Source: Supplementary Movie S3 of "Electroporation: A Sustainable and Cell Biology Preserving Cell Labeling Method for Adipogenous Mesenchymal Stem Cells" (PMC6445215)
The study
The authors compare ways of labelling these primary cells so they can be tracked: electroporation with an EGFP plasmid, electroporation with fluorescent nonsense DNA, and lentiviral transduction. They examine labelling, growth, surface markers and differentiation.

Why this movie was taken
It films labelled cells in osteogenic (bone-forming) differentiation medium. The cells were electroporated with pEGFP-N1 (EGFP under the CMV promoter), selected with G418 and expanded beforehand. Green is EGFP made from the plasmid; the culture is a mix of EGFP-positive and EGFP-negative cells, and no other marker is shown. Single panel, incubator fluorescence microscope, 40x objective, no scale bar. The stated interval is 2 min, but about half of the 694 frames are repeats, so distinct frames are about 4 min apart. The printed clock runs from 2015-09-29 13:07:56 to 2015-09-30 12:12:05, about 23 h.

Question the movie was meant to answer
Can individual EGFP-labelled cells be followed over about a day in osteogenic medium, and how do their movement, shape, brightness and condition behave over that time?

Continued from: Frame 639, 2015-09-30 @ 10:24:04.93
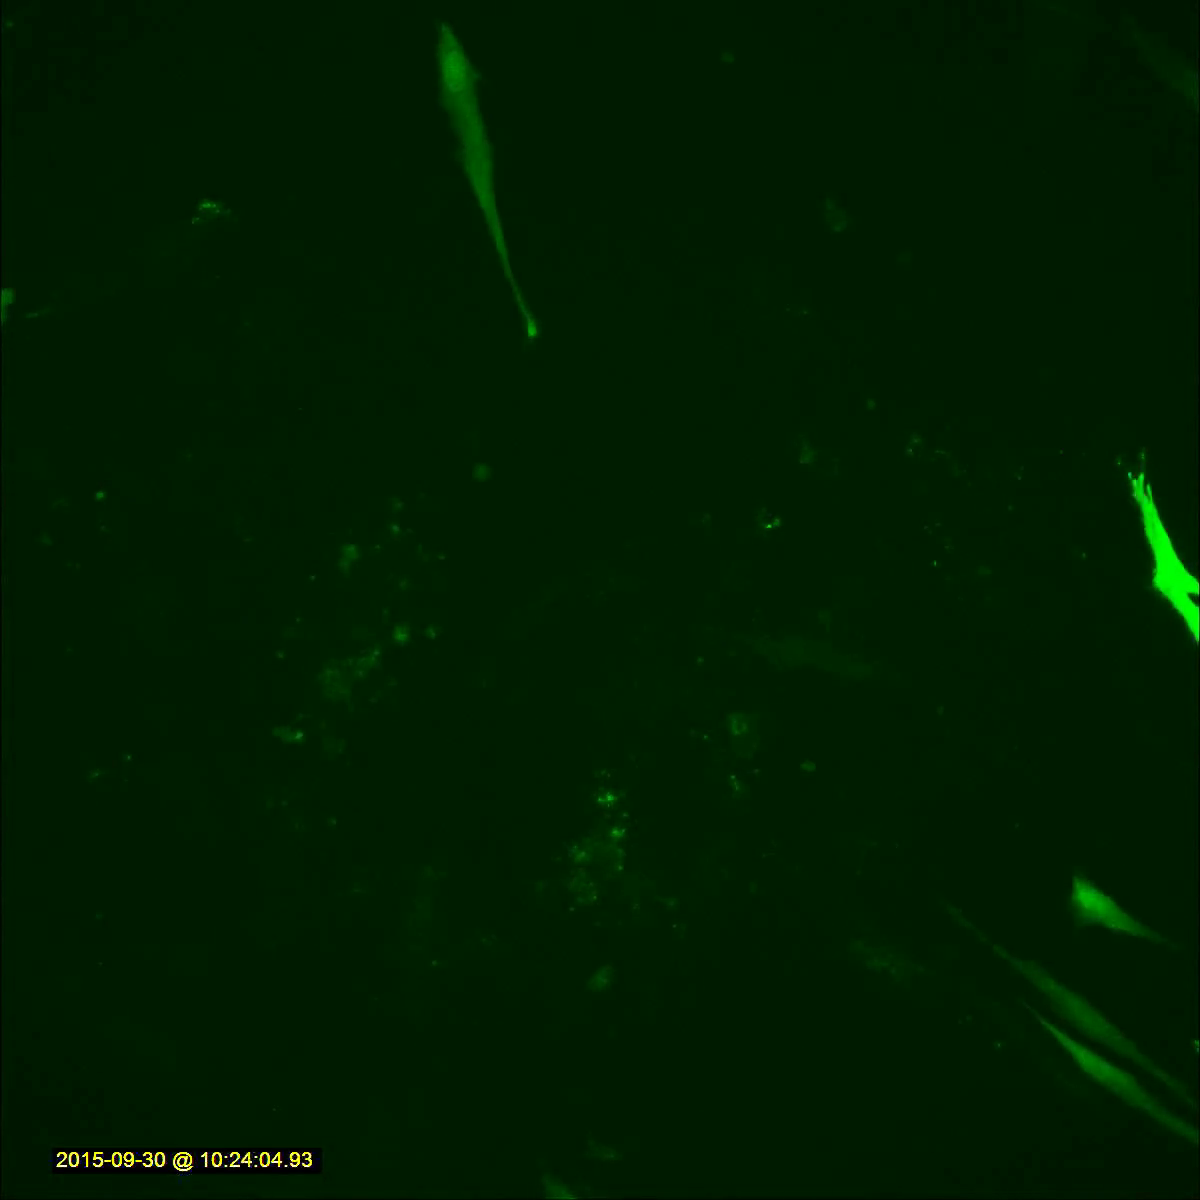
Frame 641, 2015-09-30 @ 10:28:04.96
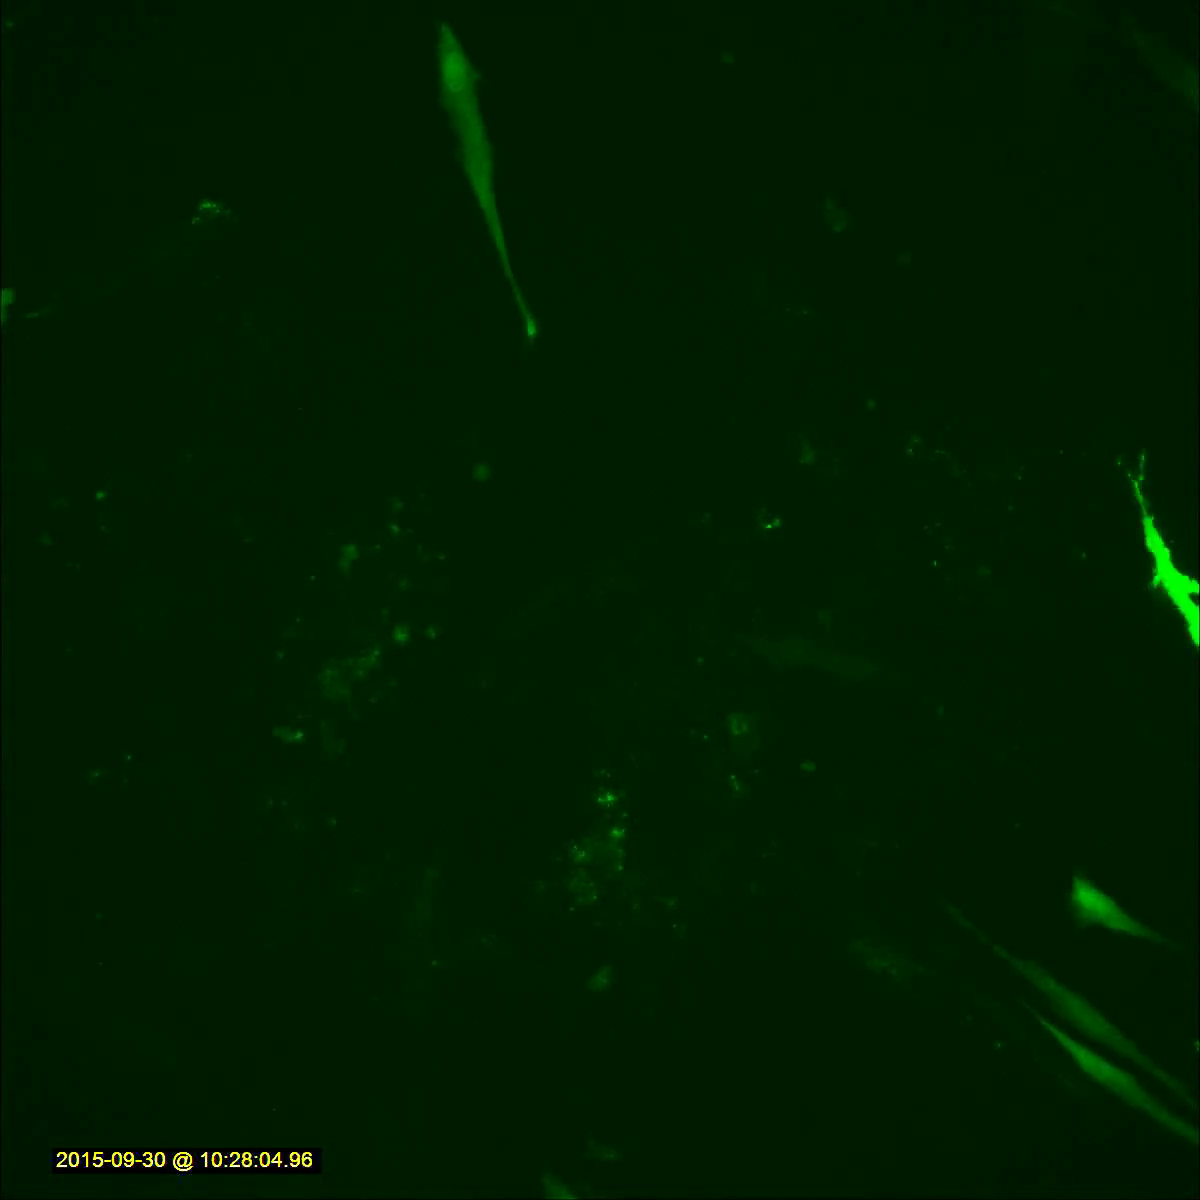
The very bright right-edge cell is now actively contracting. Within a single 4-minute step, the cytoplasm in its arm recoils toward the body, leaving a thin thread that still runs to the small forked, beaded tips. Those tips stay almost where they were, so they are probably held by residual adhesions, with the thread a retraction fibre under tension. Actomyosin contraction outpacing adhesion release would explain so fast a withdrawal.

The body's outline also turns jagged, with small spikes along its margin, which tilts my earlier "retraction or early breakdown" toward the start of collapse. Even so, no rounded blebs or loss of EGFP are visible, so its membrane is probably still intact and recovery remains possible. The signal is saturated, so any concentration of EGFP in the body cannot be judged.

The upper spindle and the lower-right spindles hold their shape and signal, so this contraction is again specific to one cell.

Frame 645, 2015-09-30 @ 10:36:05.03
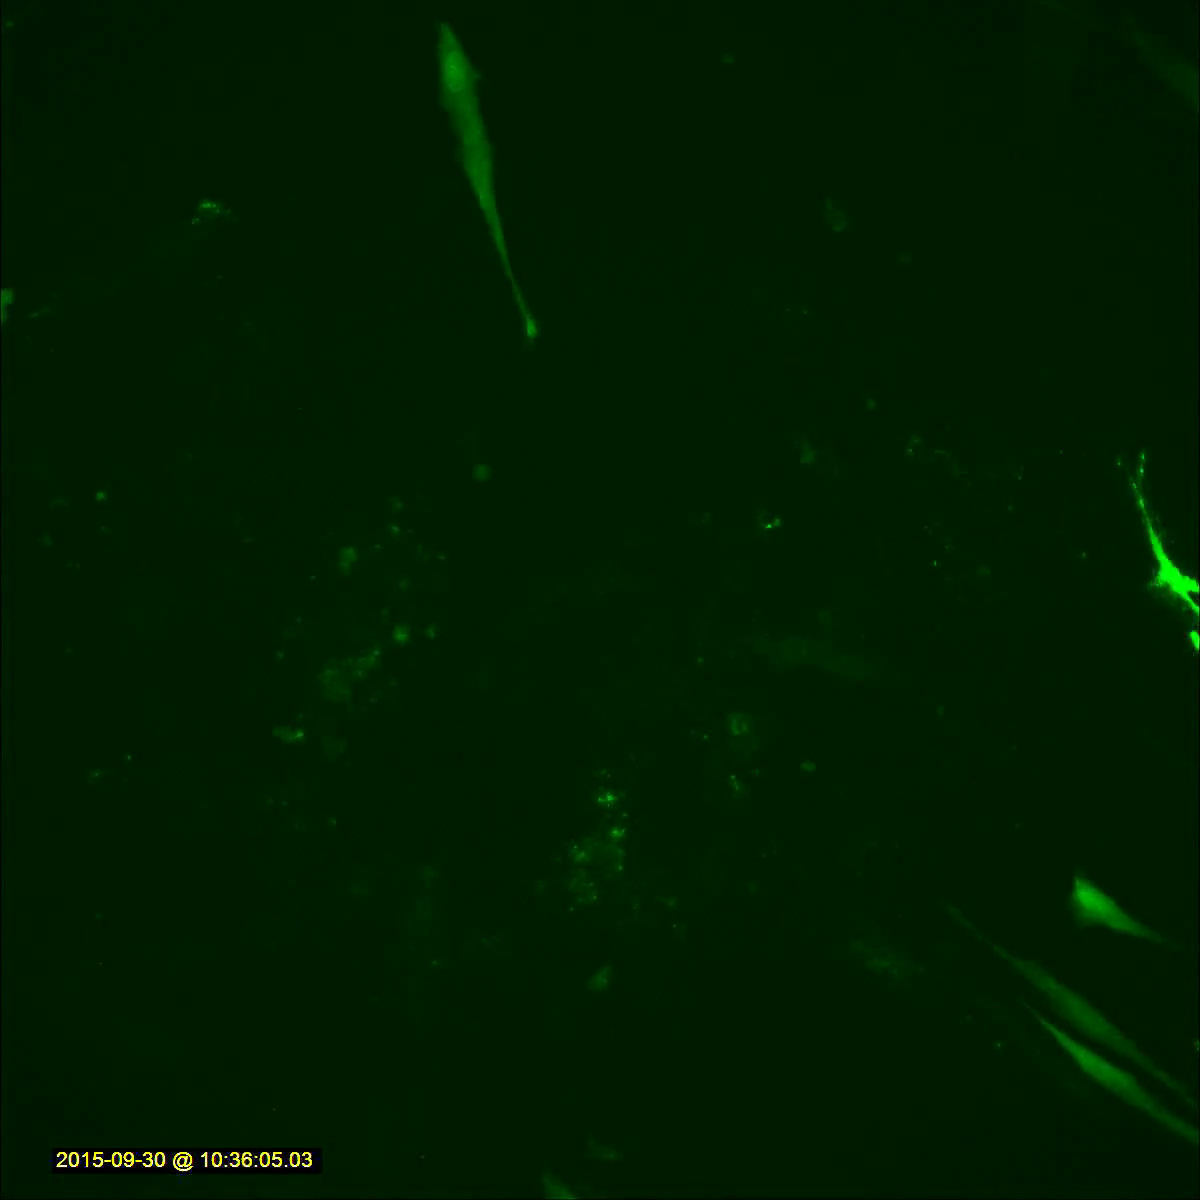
The very bright right-edge cell keeps collapsing inward, and its margins are giving way on more than one side. Over these 8 minutes its arm drains to a narrow, beaded strand, while the forked tips stay where they were and the remaining cytoplasm gathers into a compact, spiky hub. Contraction is probably still pulling against adhesions that have not released. The beads may form because a thin membrane tube under tension, with little cytoskeleton left inside, tends to break up into pearls.

The cell's lower side also pulls away: by 10:32 a gap isolates a bright piece at the field edge, and the gap widens by 10:36. The piece may be a severed fragment, or it may still connect to the cell out of view. A fine fringe around the hub probably consists of retraction fibres or tiny blebs.

Terminal collapse is now likelier than recovery, but the hub remains saturated with EGFP, so gross membrane rupture is not evident. The other spindles hold their shape.

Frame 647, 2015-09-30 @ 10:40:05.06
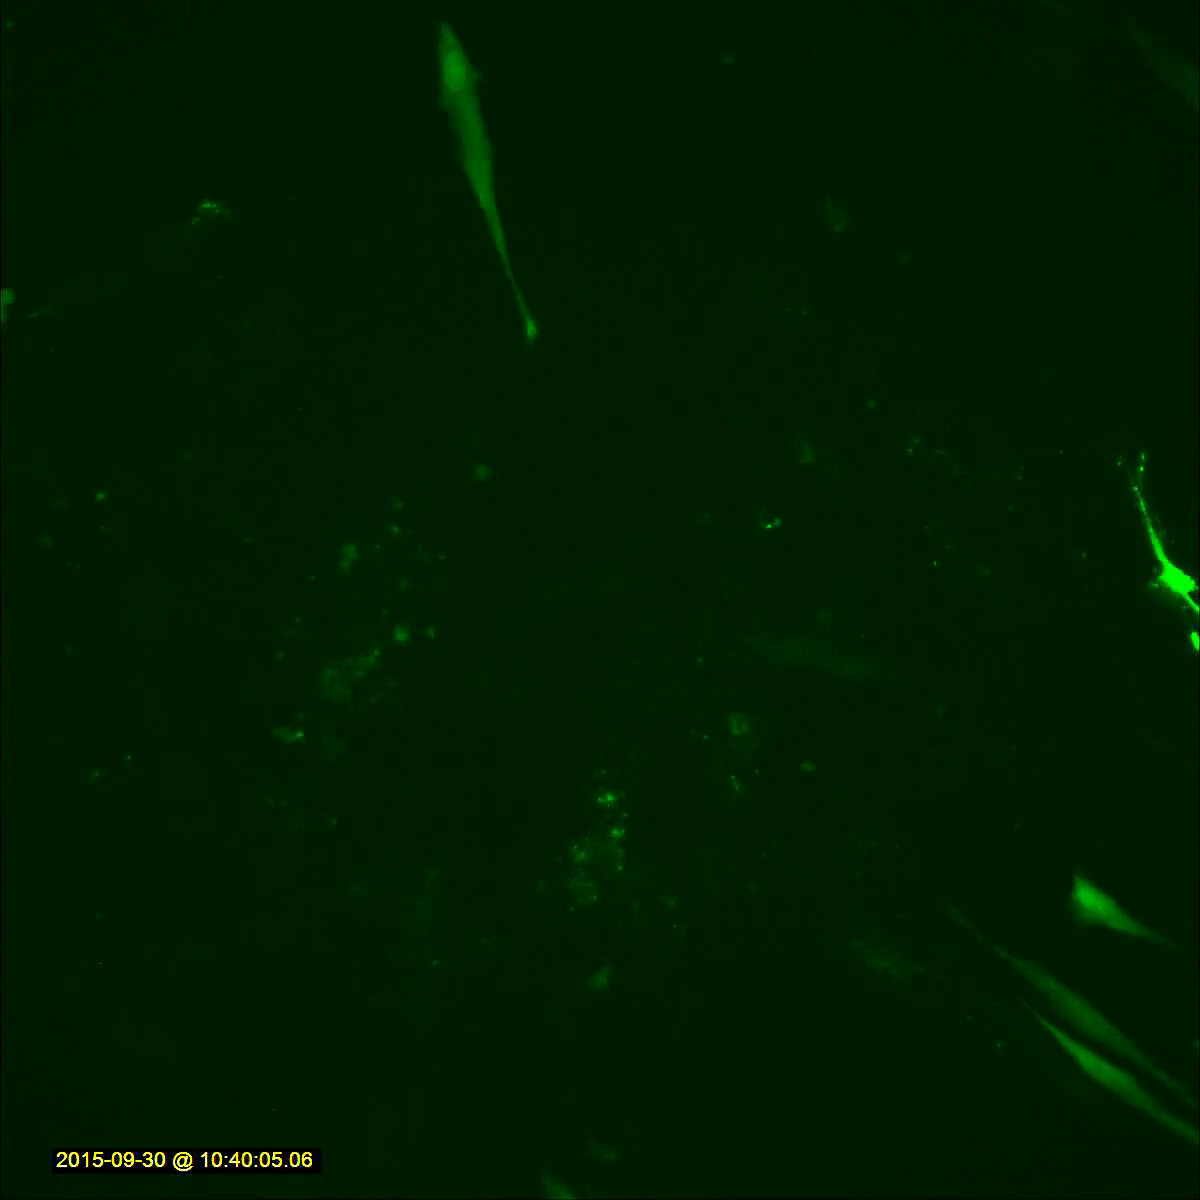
The very bright right-edge cell keeps gathering itself inward, but more slowly than in the first recoil. Its hub becomes thicker and rounder and shifts slightly toward the field edge, while its broad connection beyond the view narrows and leaves a thin strand along the lower side. This rounding suggests that cortical tension is now shaping a body that has lost much of its adhesion.

The arm thins a little more near its beaded end, yet its forked tips have not moved, so residual adhesions probably still hold them and the arm has not snapped. The isolated piece below stays bright and in place without the gap widening clearly, so it still cannot be told whether it is severed or joined out of view.

The hub remains saturated and shows no large, round blebs, so the cell is probably still in the contraction phase that preceded EGFP loss in earlier deaths. The other spindles are essentially unchanged.

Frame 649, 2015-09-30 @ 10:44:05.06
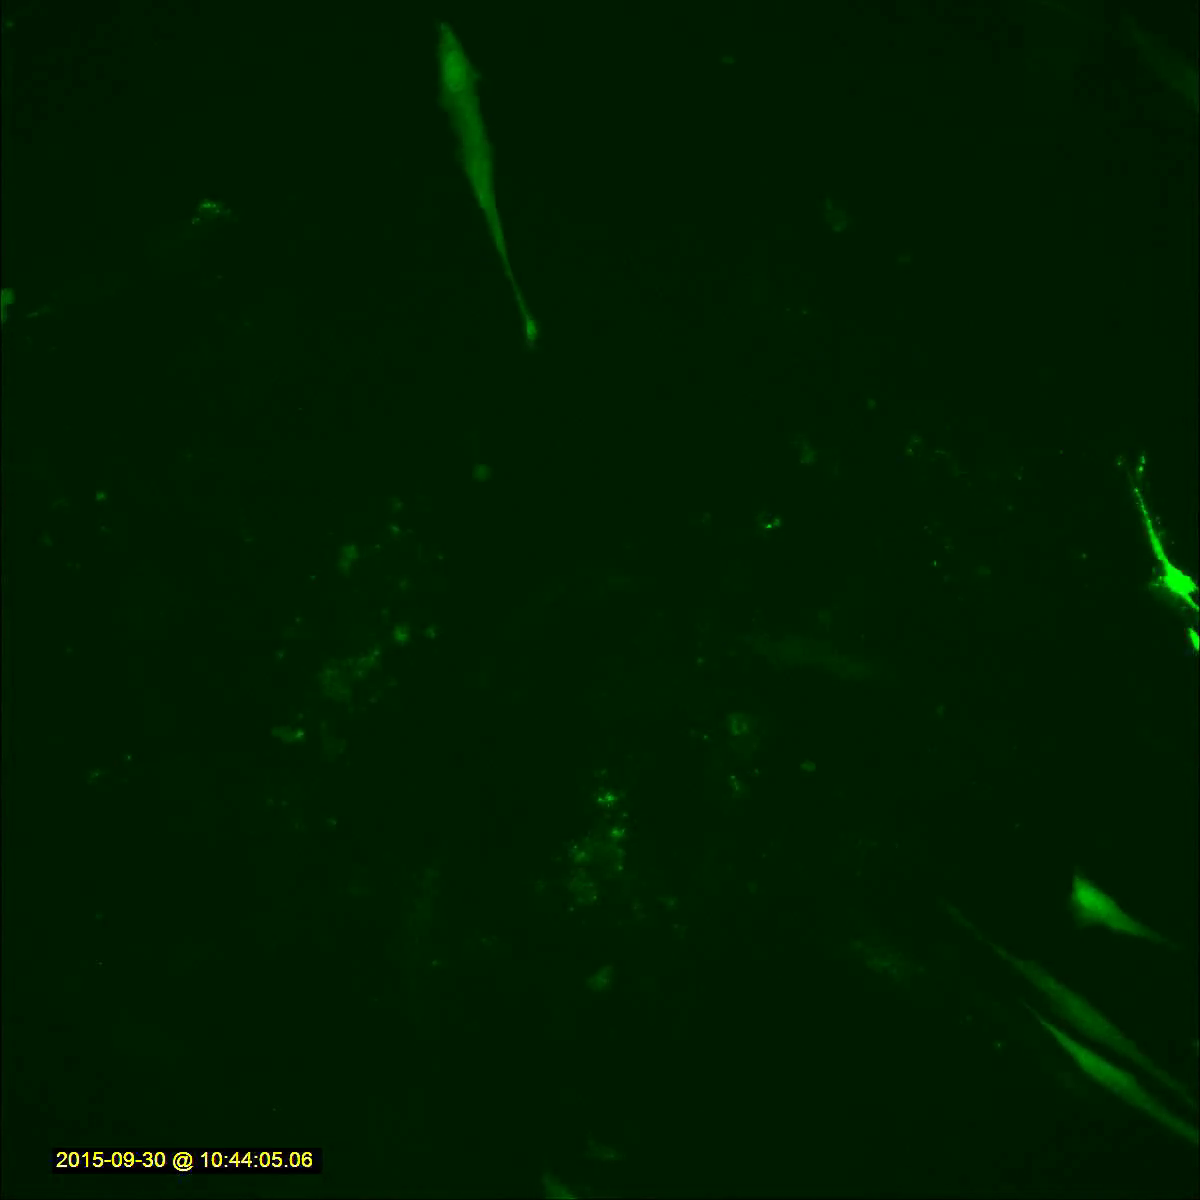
The very bright right-edge cell has nearly paused in its collapse: its hub keeps almost the same size and place over these 4 minutes, and the narrow strand toward the field edge is still there. Cortical contraction is probably now balanced by the few adhesions still holding, since the forked tips have not moved and the arm still spans the gap to them. The arm looks slightly more granular along its length, with small specks beside it, which fits continued beading of a tube emptied of cytoplasm, though the change is small.

The fringe beneath the hub may be slightly fuller, perhaps from tiny blebs or fibres, but no large lobes have formed and the hub stays saturated, so there is still no sign of gross EGFP loss. The isolated piece below also stays bright, and its membrane is probably intact. The other spindles and the older remains are essentially unchanged.

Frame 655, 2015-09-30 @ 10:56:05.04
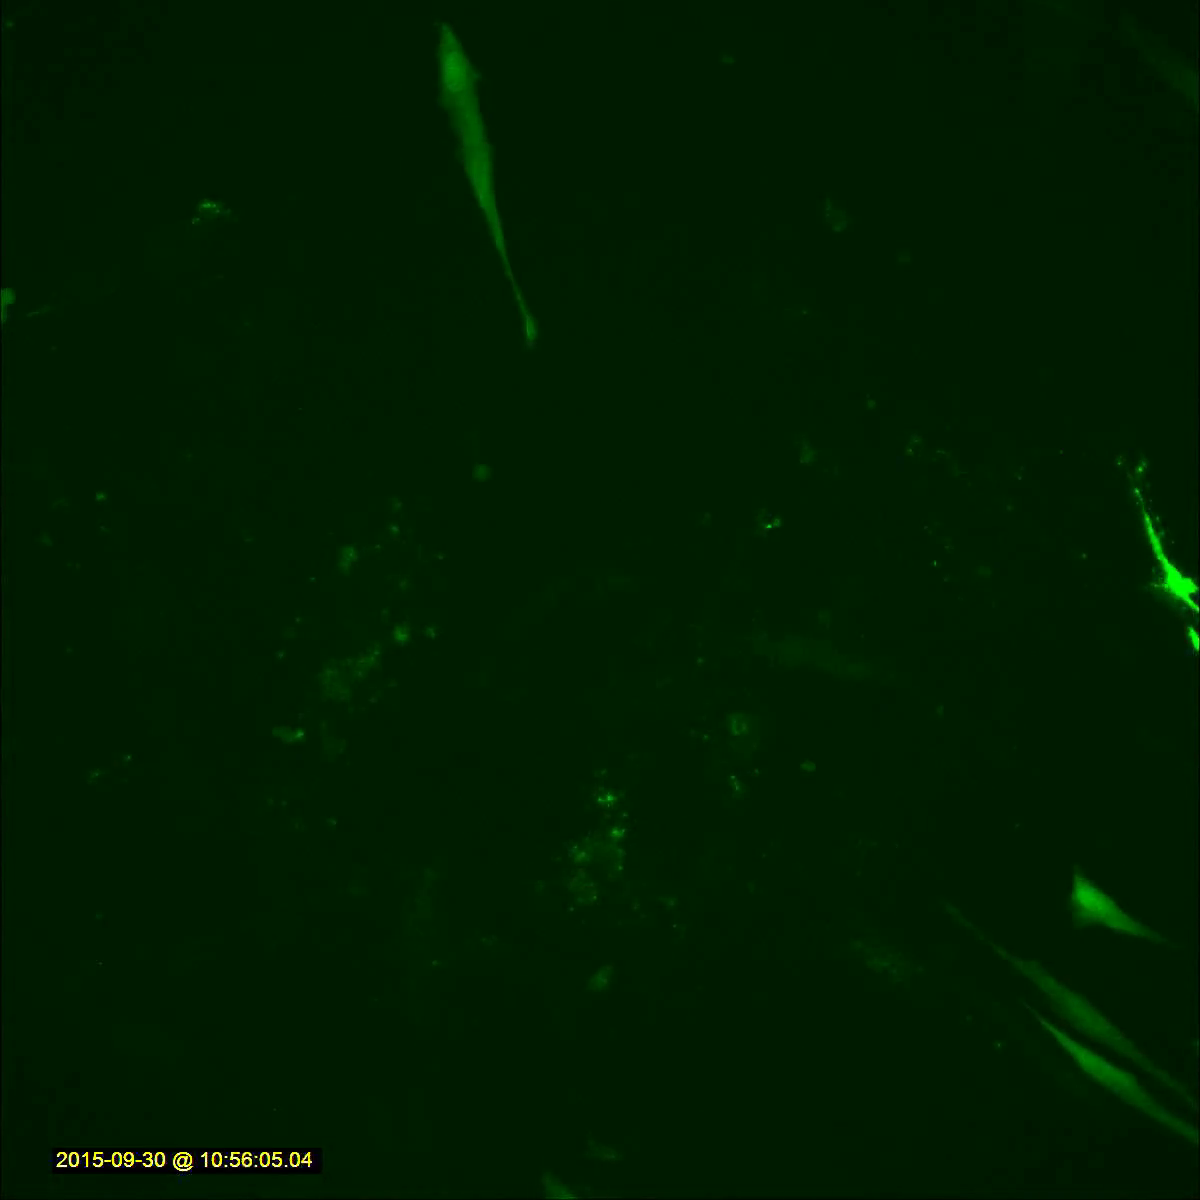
The very bright right-edge cell is still redistributing cytoplasm rather than breaking open. The part of its arm nearest the hub becomes thicker and more continuous by 10:52, while the stretch toward the forked tips stays thin and breaks up into separate beads. EGFP-filled cytoplasm has probably been squeezed partway back out of the contracted hub, or the arm has shortened and bunched up. Both would fit a cell whose cortical tension is uneven, and the saturated signal hides which is right.

The tips remain in place, so adhesions or stuck remnants still mark the cell's former reach, although the beaded gap suggests that their continuity with the arm is failing. Specks beside the arm persist and are probably small membrane fragments or retraction-fibre beads. The hub holds its EGFP without forming large blebs, so gross rupture has still not occurred, and the partial refilling shows that the collapse is not purely inward.

The other spindles change little and keep their signal.

